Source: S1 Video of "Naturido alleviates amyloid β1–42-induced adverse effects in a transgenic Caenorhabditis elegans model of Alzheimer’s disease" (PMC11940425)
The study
The authors use transgenic Caenorhabditis elegans that express human amyloid β 1-42 (Aβ) in neurons after a shift from 16°C to 23°C, as a model of Alzheimer's disease, and test Naturido, a cyclic peptide from a medicinal fungus, on their behaviour.

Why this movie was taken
It illustrates the serotonin hypersensitivity assay. Worms were grown with or without 50 nM Naturido, 48 h at 16°C then 48 h at 23°C, washed, and put in 1 mM serotonin in wells. In the scored assay (one worm per well, 5 min), a worm with no body thrashing for 5 s counted as paralyzed; this movie shows groups of worms, for overview only. After a title card, four labelled panels: top left CL2122 (control, no Aβ), top right CL2122 + Naturido, bottom left CL2355 (neuronal Aβ), bottom right CL2355 + Naturido; two wells are visible in each. No fluorescent marker is described. Asterisks mark inactive worms; an arrow marks a poorly visible worm. A clock is printed at bottom right (5:00.00 in the last frame, probably minutes in serotonin; unsure). No scale given.

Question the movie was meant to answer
How do worms of each strain, with and without Naturido, move in serotonin?

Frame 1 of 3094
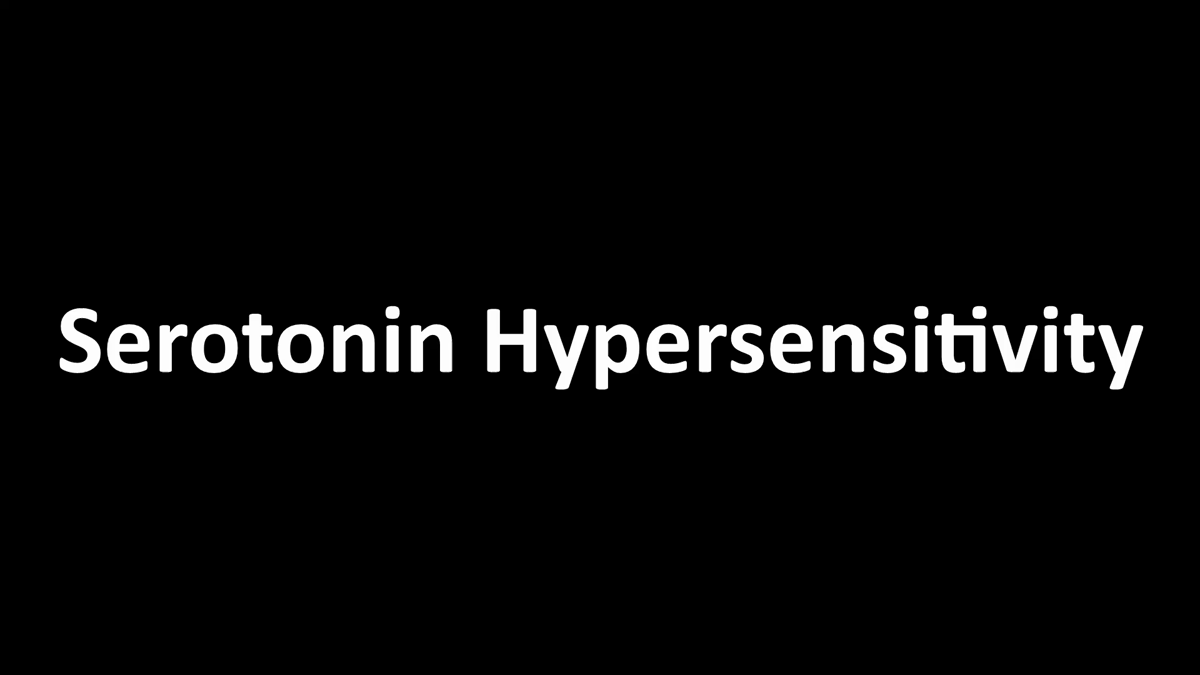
The system is a small swimming circuit inside a whole nematode. In liquid, a *C. elegans* thrashes because cholinergic motor neurons contract body-wall muscle on one side while GABAergic neurons relax the opposite side, and the bend alternates. Serotonin normally comes from a few neurons, such as NSM and HSN, and slows locomotion around food while promoting feeding and egg laying. Bathing worms in 1 mM serotonin overdrives that brake: other work shows immobilization largely through the serotonin-gated chloride channel MOD-1 and the G-protein-coupled receptor SER-4, which quiet the locomotor circuit.

CL2355 worms make human Aβ in their neurons. In this strain, as known from earlier work, warming disables mRNA surveillance and so stabilizes the Aβ transcript. CL2122 lacks Aβ. In earlier studies neuronal Aβ made worms stop sooner in serotonin, probably by disturbing synaptic transmission and shifting the balance toward inhibition. The experiment asks whether that happens here, and whether growth with Naturido preserves thrashing. Movement is only the output, so a stopped worm could reflect altered receptors, synapses, drug uptake or general health.

No worm is visible yet, only the title card, so their starting activity and any strain difference remain unknown.

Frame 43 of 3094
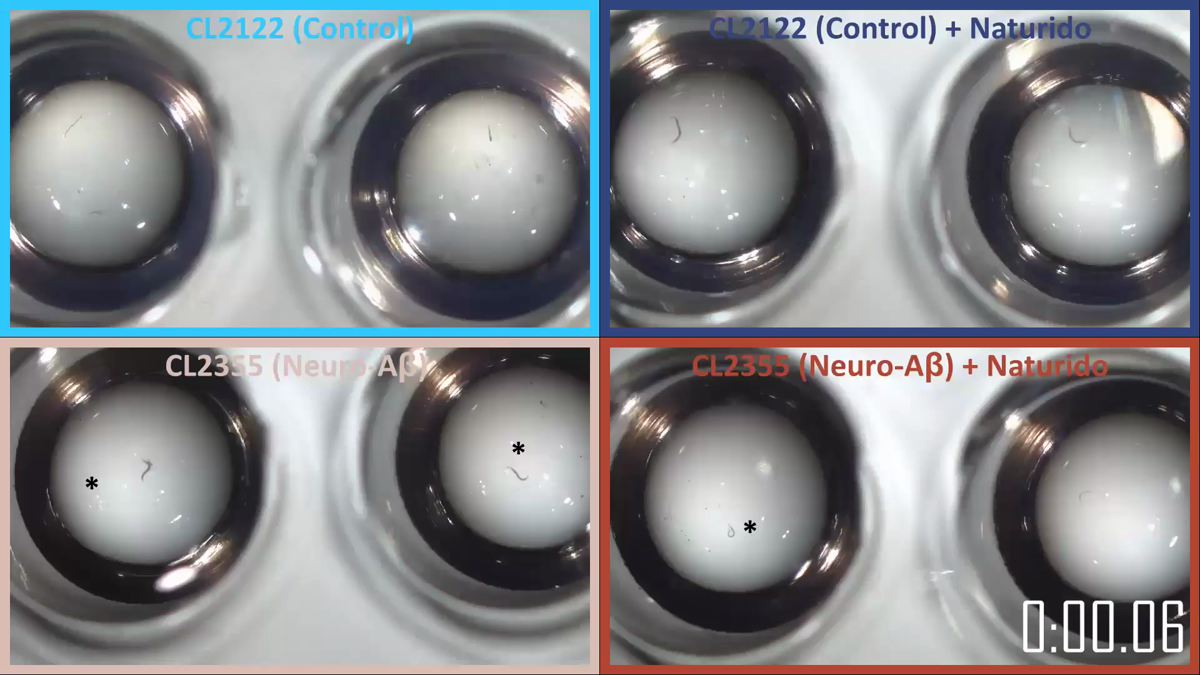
The worms are now in serotonin, and the authors already mark some Aβ-expressing animals as inactive at the start of the clock: one in each untreated CL2355 well and one in a CL2355 + Naturido well. No CL2122 worm is marked with or without Naturido. If the marks apply to this moment, the motor circuit of those Aβ worms is already quiet. Serotonin could have acted during handling before the clock began, or these worms could have been sluggish beforehand, and no pre-serotonin baseline is shown to separate the two.

Body posture cannot settle it yet. The marked CL2355 worm in one well holds an S-shape and the marked Naturido-treated one is curled into a loop, while control worms range from nearly straight to C-shaped. A thrashing worm passes through C-shapes, and a stopped worm can hold a bend, so only repeated bending over the coming seconds will show which circuits still alternate. With so few worms, a Naturido effect cannot be judged.

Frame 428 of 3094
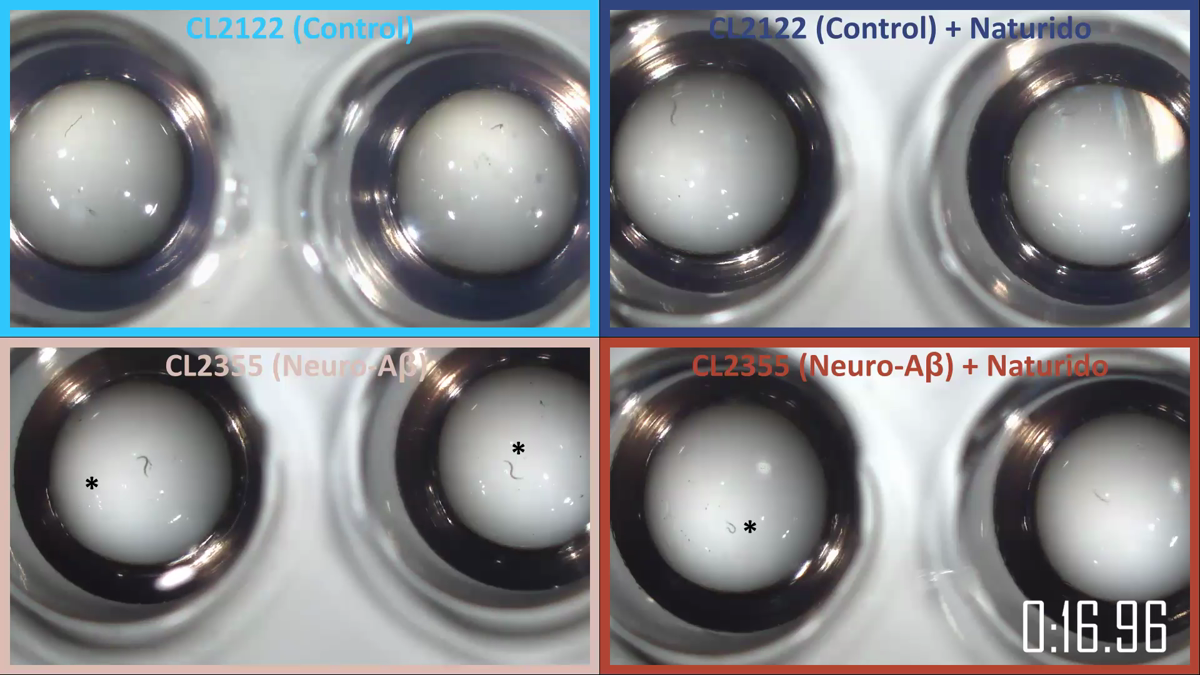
The locomotor circuits of the CL2122 worms are still alternating about 17 s in. One untreated control goes from nearly straight to strongly curved and back. A Naturido-treated control changes from a C to an S to a U and then straightens, and the worm in the other treated well also changes shape. Any serotonin brake has not yet silenced them, and Naturido does not visibly impair their swimming.

The three marked Aβ worms are far quieter. Over the whole 17 s, the looped Naturido-treated worm stays in place and only loosens its curl slightly, one untreated worm turns its hook slowly, and the other slowly reorients its S. None makes a fast, alternating bend, so slow muscle relaxation or drift could explain the little change there is. The unmarked Aβ + Naturido worm in the other well changes posture about as fast as a swimmer, so Aβ has not stopped every animal; one worm cannot show protection.

The asterisk in the first CL2355 well sits well away from the hooked worm, but that is the only worm visible there, so it most likely refers to that animal.

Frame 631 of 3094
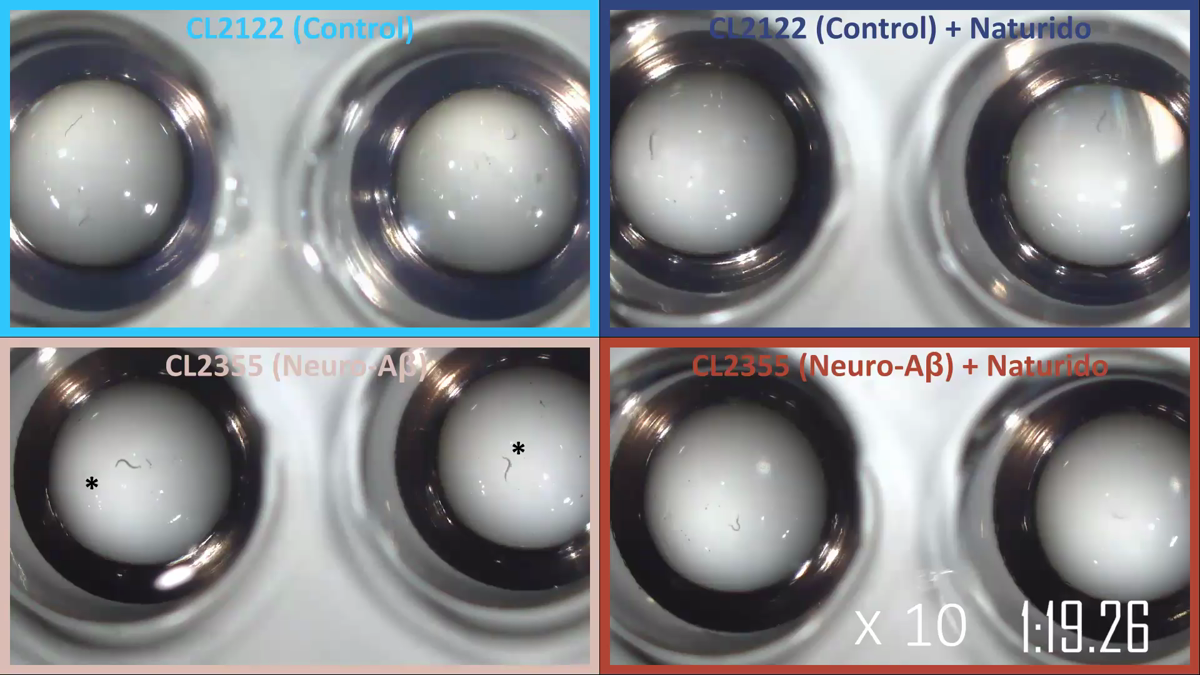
Serotonin's brake on the Aβ worms' motor circuit looks partial and reversible, with and without Naturido. The looped, Naturido-treated Aβ worm holds its curl for just over a minute, loses its inactive mark at about 1:06 and opens into a hook by 1:19. Its muscles and motor neurons can evidently still act, so its earlier stillness was a pause, not permanent paralysis as frame 43 might have suggested. Its circuit is probably near a threshold where excitation occasionally overcomes serotonergic inhibition, though drift could add to the change.

In the first untreated CL2355 well, the mark vanishes at about 0:37, just as the only worm there swings from its hook into a long wave within about 5 s. It then holds the wave, and the mark returns at about 1:17. The mark thus follows this animal, which has paused, moved and paused again. The other untreated worm changes its bend only slowly and stays marked.

The second Naturido-treated Aβ worm keeps changing posture, and CL2122 worms still relocate, one treated control crossing its well. Tenfold playback now undersamples thrashing, so rates cannot be compared. Revival occurs here in an untreated worm too, so it cannot be credited to Naturido.

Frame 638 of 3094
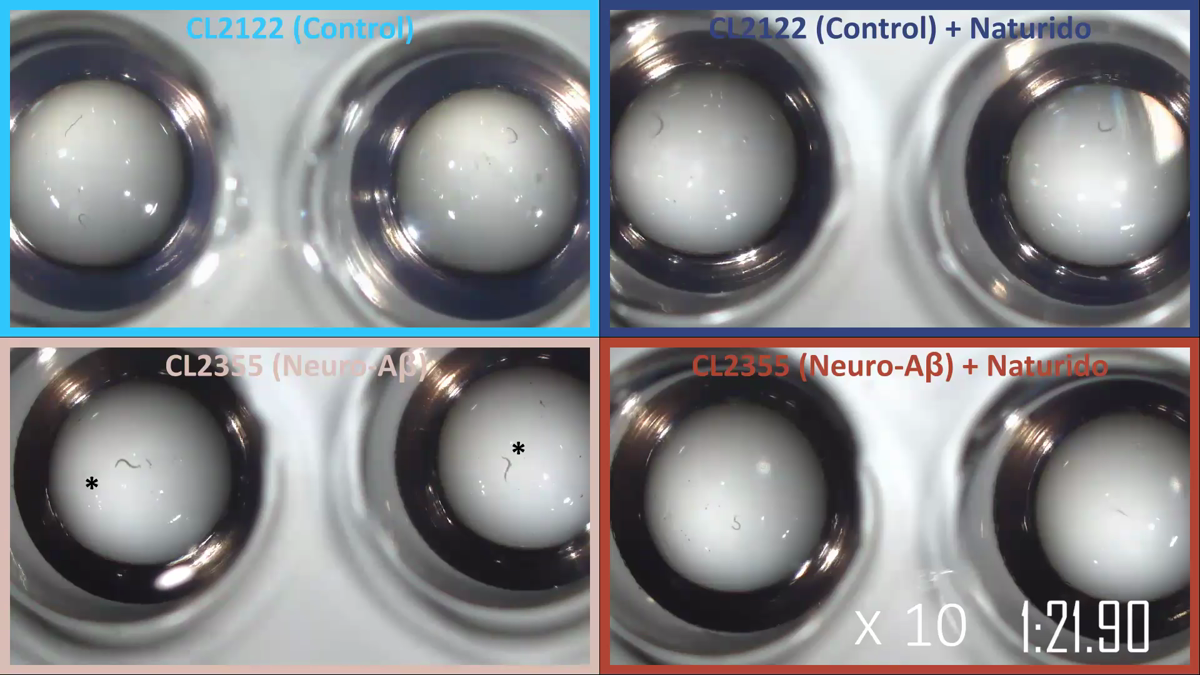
Serotonin's brake shows most clearly in the untreated Aβ worms, whose motor circuits produce almost no net bending over these 2.6 s. The long wave-shaped worm in the first CL2355 well and the S-shaped worm in the second keep nearly the same shape and place. Healthy worms in liquid usually make one to two full bend cycles per second, so continued thrashing would be unlikely to return both to the same pose by chance. The wave-shaped worm's earlier extension therefore did not lead to visible sustained swimming, though this interval is shorter than the 5 s criterion.

The circuits of CL2122 worms still drive dorsal and ventral muscles unequally in turn: an untreated worm curls into a hook, and treated ones deepen gentle arcs into C- and U-shapes. Among Naturido-treated Aβ worms, one straightens from a shallow curve, while the revived worm changes its hook only slightly. The revival probably restored weak bending rather than vigorous swimming, and single worms still cannot establish a Naturido effect.

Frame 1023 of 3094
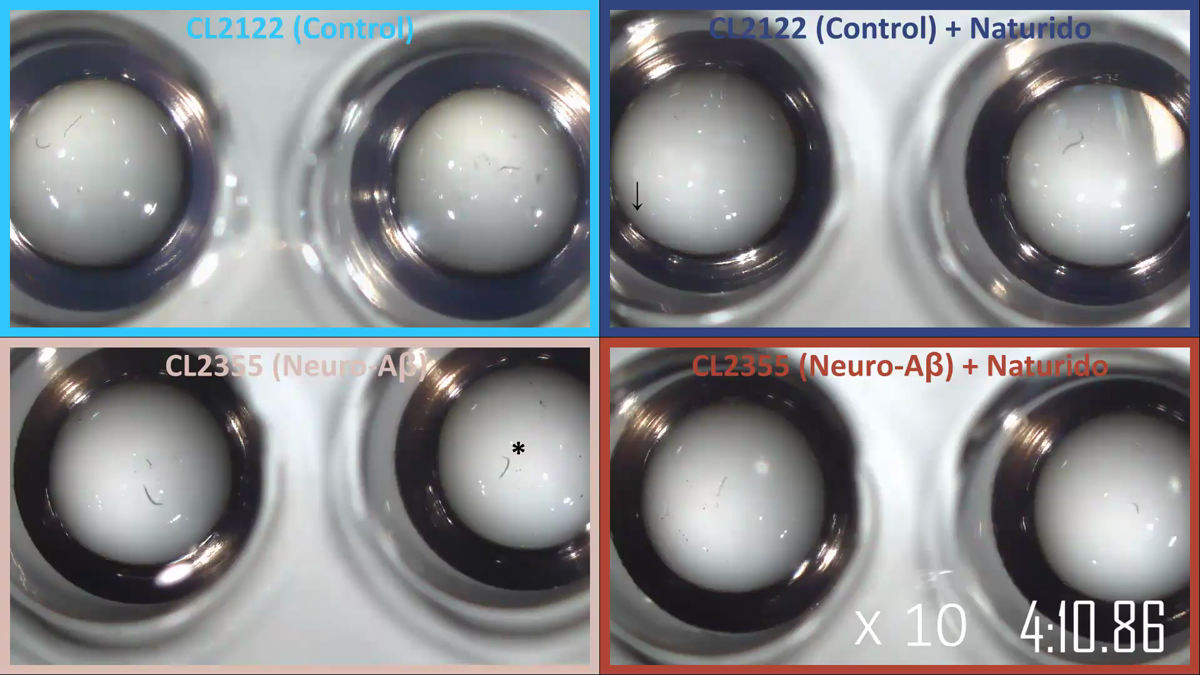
The revived, Naturido-treated Aβ worm goes beyond weak bending: from about 1:30 it takes a new shape at nearly every sample, and after about 3:20 it travels widely across its well. Its motor circuit has therefore returned to sustained alternating drive in the continued presence of serotonin. The other treated Aβ worm repeatedly changes bend and position as well, and neither is marked.

Serotonin's brake is weaker or absent there and firmest in the second untreated CL2355 well, which stays marked throughout. Its worm never makes a fast bend; it only relaxes its S slowly and steadily into a gentler curve, consistent with an unstimulated muscle losing tension or with drift.

The worm in the first CL2355 well lies between these states. Its mark goes off at about 1:46, 2:57 and 3:34 and comes back in between, while it turns slowly and shifts from a wave to a C-shape. It moves more, on average, while unmarked. Its circuit seems to pause and restart without regaining vigorous swimming, so some revival needs no Naturido.

CL2122 worms still relocate, with a treated one going to the poorly visible well edge. Naturido may shift the balance toward excitation, but two worms cannot show this.

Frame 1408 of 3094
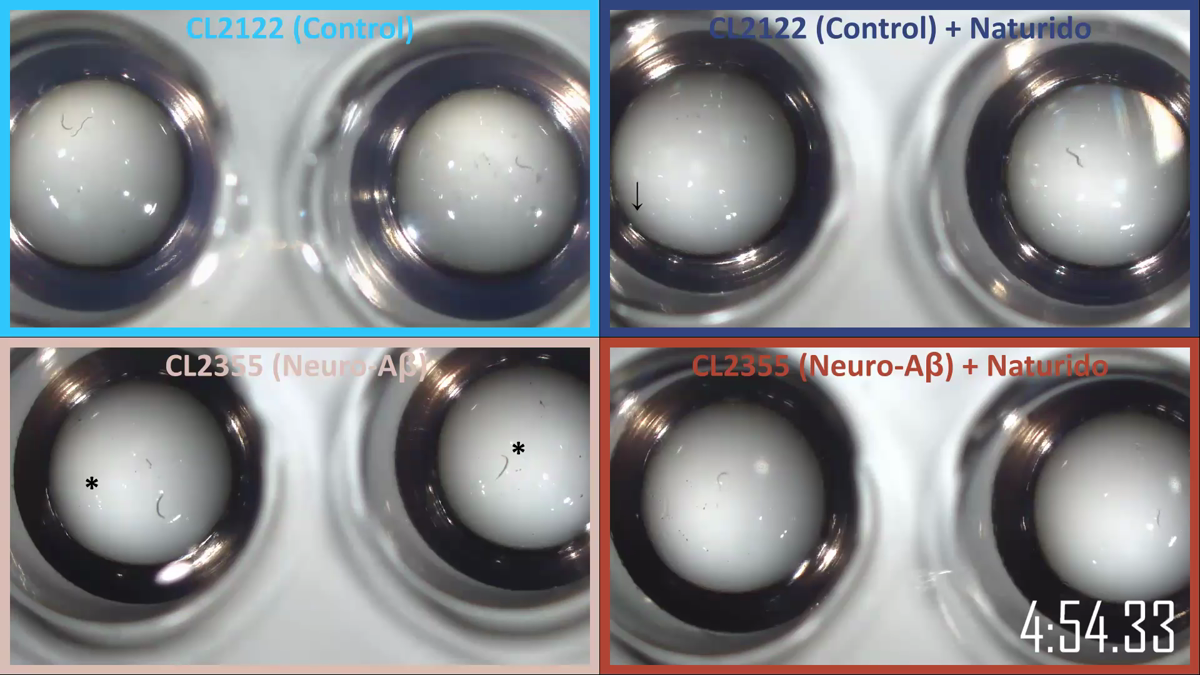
By nearly 5 min, serotonin has not silenced the swimming circuit in general, and the weakest motor output is still in the untreated Aβ worms. Back at normal playback speed, the worm in the second CL2355 well keeps the same gentle curve from 4:43 to 4:54, with no twitch in samples about 0.27 s apart. That is more than twice the 5 s criterion, so its circuit is paused by the authors' own rule. The worm in the first CL2355 well first opens and closes its C-shape a little, then stops, and its inactive mark returns at about 4:48. Its pauses and restarts therefore continue to the end of the exposure.

Both Naturido-treated Aβ worms keep bending. The revived one changes between C-, S- and nearly straight shapes at almost every sample while it travels, and the other curls and straightens. Among CL2122 worms, a treated one passes from a C to a closed loop to an S within about 10 s, so its muscles still alternate strongly. The pattern fits Aβ-enhanced serotonin sensitivity eased by Naturido, but with one worm per well, worm-to-worm variation remains an alternative.

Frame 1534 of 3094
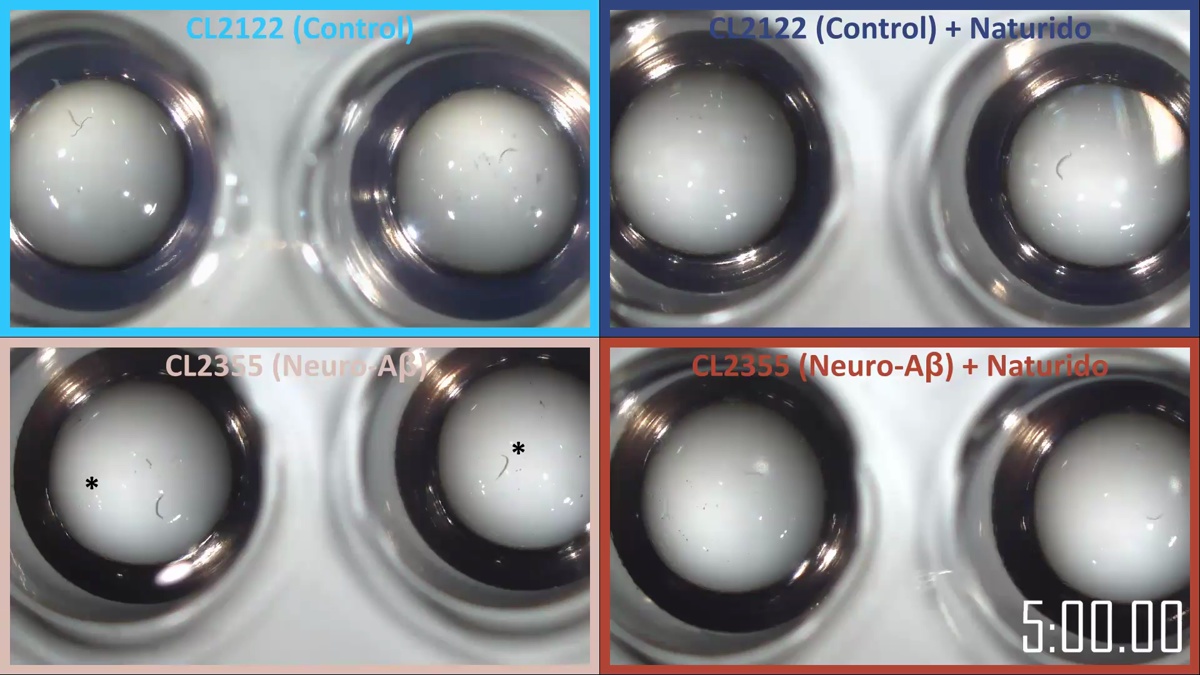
Over the last few seconds before five minutes in serotonin, the motor circuits of the untreated Aβ worms stay quiet. The worm in the second CL2355 well has now held the same gentle curve since 4:43, without a visible twitch at samples about 0.27 s apart. The worm in the first well, marked inactive again since about 4:48, also keeps its C-shape and place to the end. Both therefore finish paused for longer than the 5 s criterion, although the first has already shown that such a pause can end.

The other circuits still drive bending. A treated CL2122 worm passes through a tight loop, a straighter pose, an S and a C, and untreated controls also change posture. Both Naturido-treated Aβ worms reorient: one swings around while bending and straightening, and the other uncurls and shifts. The treated control at the well edge cannot be judged.

Stillness with held bends probably reflects suppressed alternating motor drive. These end states fit Naturido easing Aβ-linked hypersensitivity, but the scored assay must test that.

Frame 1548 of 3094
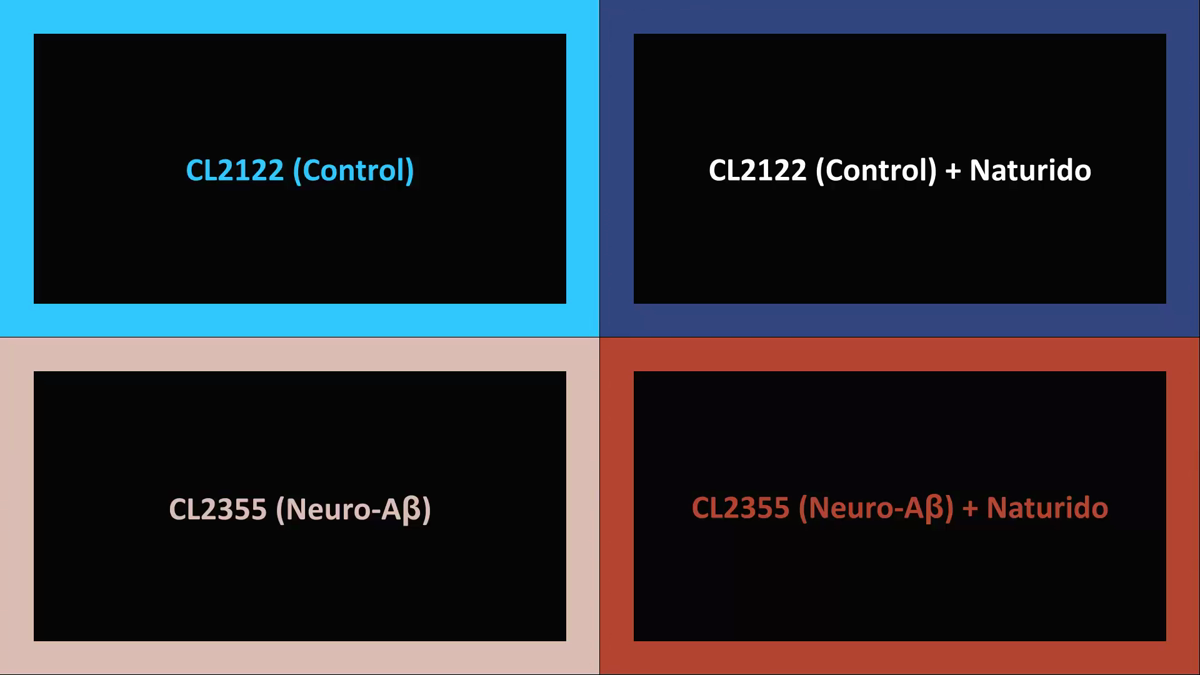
The first recording stops at five minutes in serotonin and the four condition labels return without worms, so this interval says nothing new about any motor circuit. The disappearance of the animals is an edit, not a response. At the end of that recording, untreated Aβ worms were nearly still while both Naturido-treated Aβ worms and the visible, judgeable CL2122 controls kept bending.

About half the movie remains, so probably either a second set of wells or a replay follows. New animals would be the more useful case. If serotonin again quiets mainly untreated Aβ worms, a consistent shift toward inhibition by Aβ, eased by Naturido, becomes more plausible than chance differences between a few individuals. A replay would add no independent evidence. Recovery after serotonin washout, which would separate reversible inhibition from lasting damage, has not been shown.

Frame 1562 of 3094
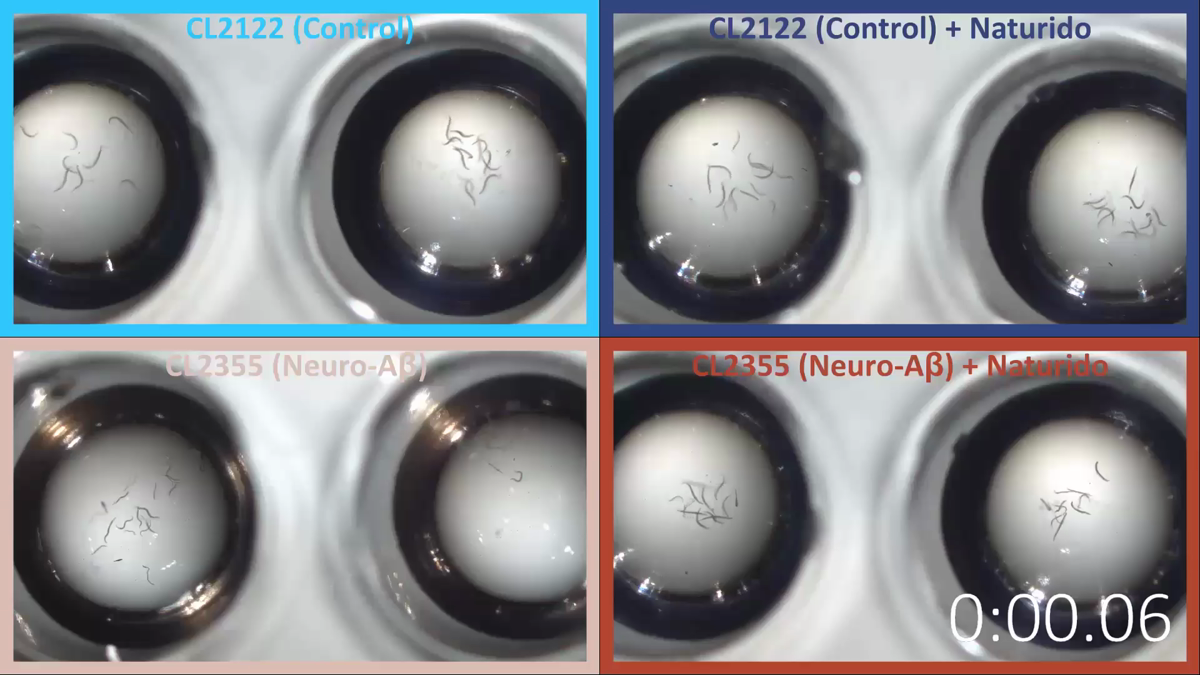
The second half brings new animals rather than a replay, so serotonin's brake can now be watched across many motor circuits. Most wells hold a group of worms at the start of a fresh clock, instead of the single animal per well seen before. The second untreated CL2355 well is the exception, with only a few clearly visible.

No worm is marked inactive yet, and a single moment cannot show whether dorsal and ventral muscles are alternating. Bends and hooks appear in CL2122 worms with and without Naturido and in untreated Aβ worms. Several Naturido-treated Aβ worms are straighter, but a swimming worm passes through straight poses too, so this says nothing about drive. Not every thin, dark shape need be a live worm: the first untreated CL2355 well also holds a branched tangle, a short rod and a thin kinked thread.

The worms lie clustered, probably because they settled together after transfer rather than through social attraction. Contact could nudge a paused worm, so sustained bending by individuals, not passive shifts, must be the test of Aβ hypersensitivity and Naturido protection.

